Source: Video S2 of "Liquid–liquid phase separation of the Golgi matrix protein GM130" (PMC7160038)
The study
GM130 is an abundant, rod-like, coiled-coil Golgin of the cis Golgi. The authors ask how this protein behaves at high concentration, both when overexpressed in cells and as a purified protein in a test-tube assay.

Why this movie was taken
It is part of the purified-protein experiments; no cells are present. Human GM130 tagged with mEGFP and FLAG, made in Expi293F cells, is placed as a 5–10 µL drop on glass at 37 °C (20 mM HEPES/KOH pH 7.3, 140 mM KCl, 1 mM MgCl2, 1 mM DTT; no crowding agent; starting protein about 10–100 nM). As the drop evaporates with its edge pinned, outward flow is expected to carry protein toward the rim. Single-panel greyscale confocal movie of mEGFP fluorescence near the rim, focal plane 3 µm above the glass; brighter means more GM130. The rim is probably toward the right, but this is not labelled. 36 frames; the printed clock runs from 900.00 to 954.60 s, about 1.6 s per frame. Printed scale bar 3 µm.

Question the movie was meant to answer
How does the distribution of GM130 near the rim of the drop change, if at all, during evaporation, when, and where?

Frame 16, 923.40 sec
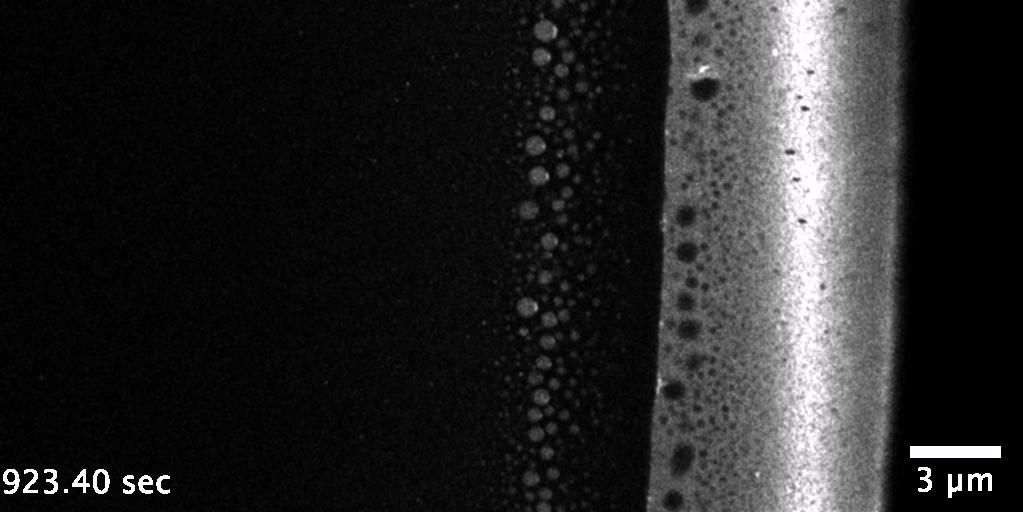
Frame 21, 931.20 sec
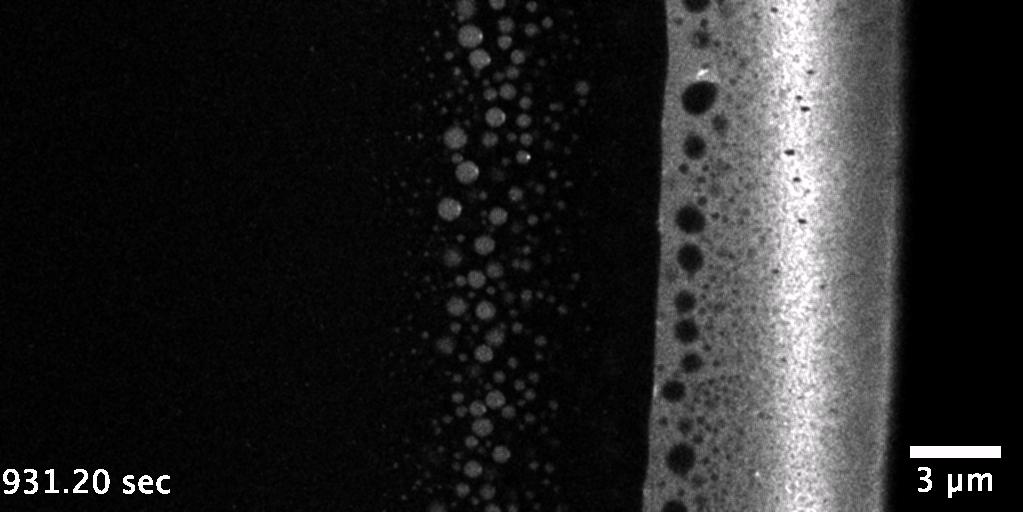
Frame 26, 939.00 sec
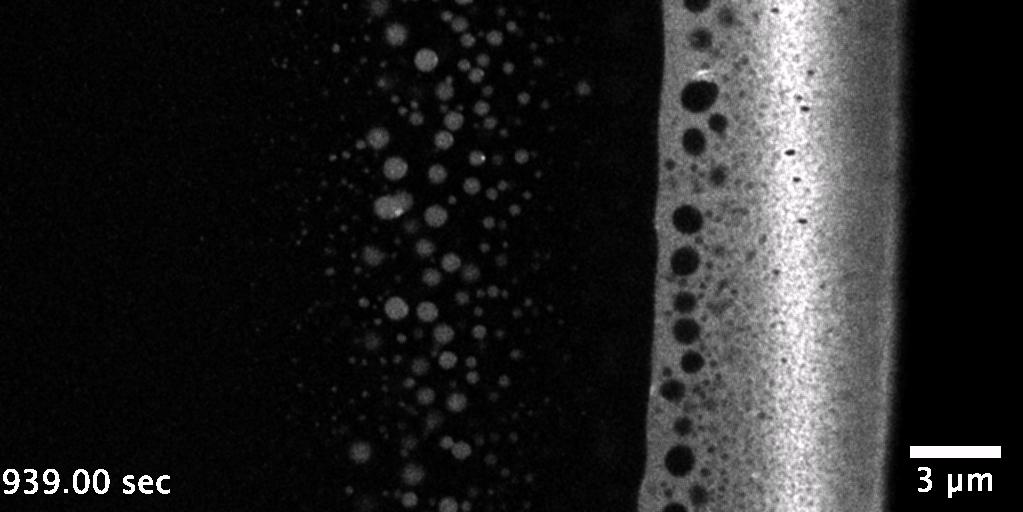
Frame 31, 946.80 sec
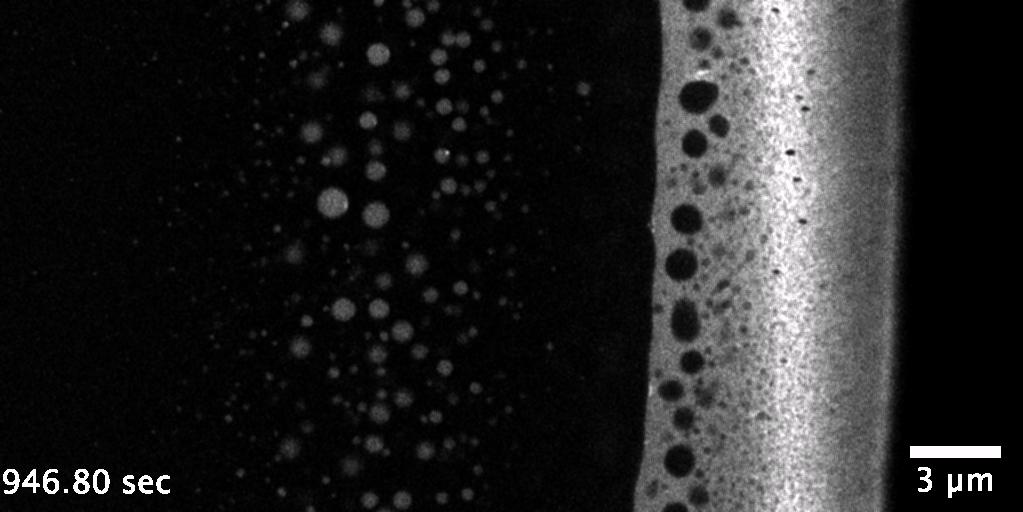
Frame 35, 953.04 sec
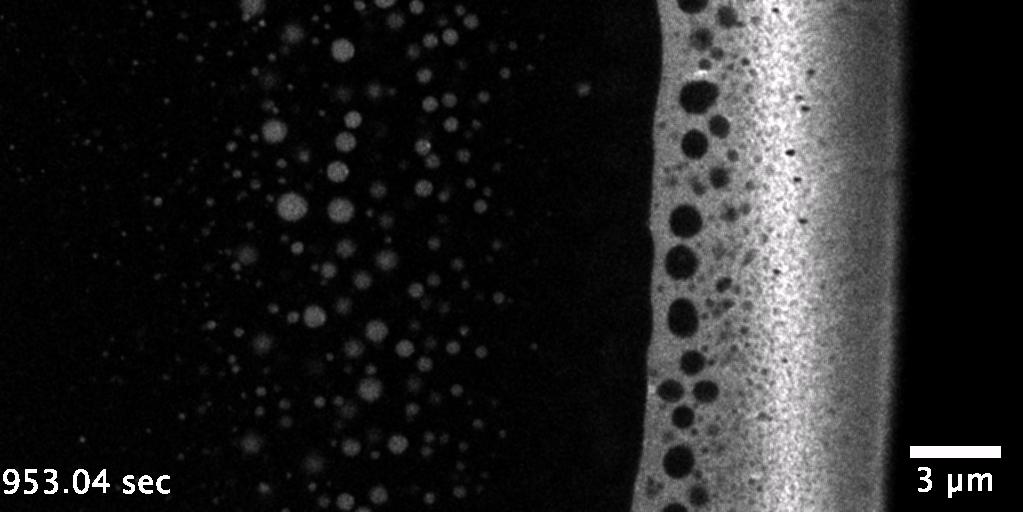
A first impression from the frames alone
GM130 droplets show far too little Brownian motion for free spheres in watery buffer. Seen: the droplet arrangement can be followed from frame to frame. The large ~0.9 µm sphere drifts steadily inward from 940.56 to 954.60 s, but wanders only about 0.1–0.2 µm parallel to the rim. The small rimward droplet keeps essentially the same place for about 27 s. Established physics: by Stokes–Einstein, a 0.6–0.9 µm sphere in water at 37 °C has D of about 0.7–1 µm²/s. It should wander more than 1 µm per 1.6 s frame and about 4 µm over 14 s. Inference: effective mobility is lower by roughly two to three orders of magnitude. Either the dilute phase is very viscous or weakly gelled, or the droplets sit in or under a protein-laden surface film and move as a sheet. The film seems more likely, because GM130 clears a zone about 2 µm wide within 1.6 s, which needs fairly fast molecular transport. This challenges the earlier note that droplets drift in free liquid, and it affects how inward motion and fusion are read.

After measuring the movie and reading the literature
GM130 droplets jiggle hundreds of times too little
In one recording, all 105 protein droplets that could be followed near the edge of a drying drop jiggled at least about 390 times less than spheres of their size would in water; why is untested, with contact with a surface and a thick or mesh-like surrounding liquid both possible.

What is shown comes from one movie. Droplets that condense inward of the GM130-rich layer drift slowly and barely wander. All 105 of 105 tracked droplets diffuse sideways more than 300 times less than spheres of their size in water (lowest 389, median 1,126). Long tracks cover only 27% of detections, mostly missing small faint spots, but 598 of 763 large bright ones. With a wide 1.5 µm gate, 677 of 678 large droplets still relink, 87% within 0.5 µm, against 15% for simulated water diffusion. Tracking-free correlation agrees. Steps are not localisation noise, and the layer does not drift. So the first reader's observation stands.

Two regularities narrow the cause. Diffusion falls roughly as one over radius, equivalent to 0.7-1.1 Pa·s. And larger droplets glide inward about twice as fast as small ones at the same place, with neighbours' lateral steps almost uncorrelated (0.10, 0.02, -0.04). That speaks against the reader's moving sheet, although independent sliding at an interface remains possible.

The mechanism is untested, since no z-stack, beads or passivated slide exist. I lean to contact with a solid boundary (about 40%): the slide was exposed glass, and glass is known to hold condensates. Several results go against it: the plane is stated as 3 µm above glass, sharp and blurred droplets lie side by side and move alike, overlaps do not show a single layer, and only 1 of 105 tracks is truly stuck. A thick or mesh-like dilute phase (about 33%) explains the size law more simply, and a GM130 fragment forms networks in this assay. But neighbour coupling is weaker than simulated, the MSD is not subdiffusive, and protein cleared across about 1.6 µm within one frame.

Repetition is not testable: the other movie is a cartoon. Hand-read Fig. 5B droplets shift more than this mobility predicts, so the effect may be local to this drop.

In the source paper, Figs 4-6 and S2-S4, Appendix S1 and the docx legends give fusion, FRAP, concentrations and stills, not droplet diffusion or inward drift. The nearest opened papers show surface-suppressed condensate motion and inward drift with rim pinning in a drying two-phase drop. What remains new is narrow: the size law and size-dependent glide here. The practical point is that these droplets should not be read as free in watery buffer.

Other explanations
(a) Very viscous or mesh-like dilute phase, about 33%. For: D times r nearly constant, blurred and sharp droplets alike, stable focus (median intensity CV 0.18); the CC3 fragment of GM130 forms a network-like texture in the same assay (Fig. S3C; a different construct, weak hint). Against: coupling weaker than simulated (though droplets at different depths would weaken it); intensity lost across about 1.6 µm between frames 9 and 10, hard in a plain liquid this thick but possible in a mesh; a gel should give subdiffusion, alpha is slightly above 1; no crowder, protein desalted.

(b) Surface film moving as a sheet (the reader's choice), about 15%. Against: size-dependent speed, weak neighbour correlation. Independent sliding in or under a film remains possible.

(c) Squeezing in the thinning wedge, about 8%. For: inward drift, larger is faster. Against: small inner droplets are also slow (step SD 0.11 µm, 46 short tracks).

(d) Artefact of clock, scale or tracking, about 4%. Against: wide-gate and tracking-free controls; the frame interval would have to be wrong several-hundred-fold.

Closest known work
Nearest: PMC10888978 (opened): condensates adhere to poorly passivated glass, move and rotate freely on Pluronic F127, and tethers arrest them while nearly spherical. Same: a surface suppresses whole-droplet motion. Differs: other proteins, no drying drop, no inward glide, no diffusion against size in the passages read.

PMC12262706 (opened): untethered FUS condensates show Brownian motion on PEG glass, tethering suppresses it.

PMC8160217 (opened): in a drying PEG/dextran drop, droplets move to the centre against coffee-ring flow (about 6 µm/s, attributed to Marangoni flow) and are pinned near the rim. Same: inward drift, pinned rim droplets. Differs: polymers, faster; diffusion not the subject in the passages read.

PMC7589415 (opened): golgin condensates in cells; no in vitro mobility in passages read. PMC7483418: abstract only.

Left as new: only the measured size law and the size-dependent inward glide of GM130 droplets in this one drying drop.

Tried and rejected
Mistracking and gate censoring: rejected for large droplets by wide-gate relinking (677 of 678) and by patch correlation; for the smallest faint spots only the patch correlation speaks. Localisation noise: rejected, lag-1 near 0. Stage drift: rejected. Coherent sheet: not supported. Single layer by projected overlaps: inconclusive. Stretching flow with v set by position: v hardly depends on x within the moving band.

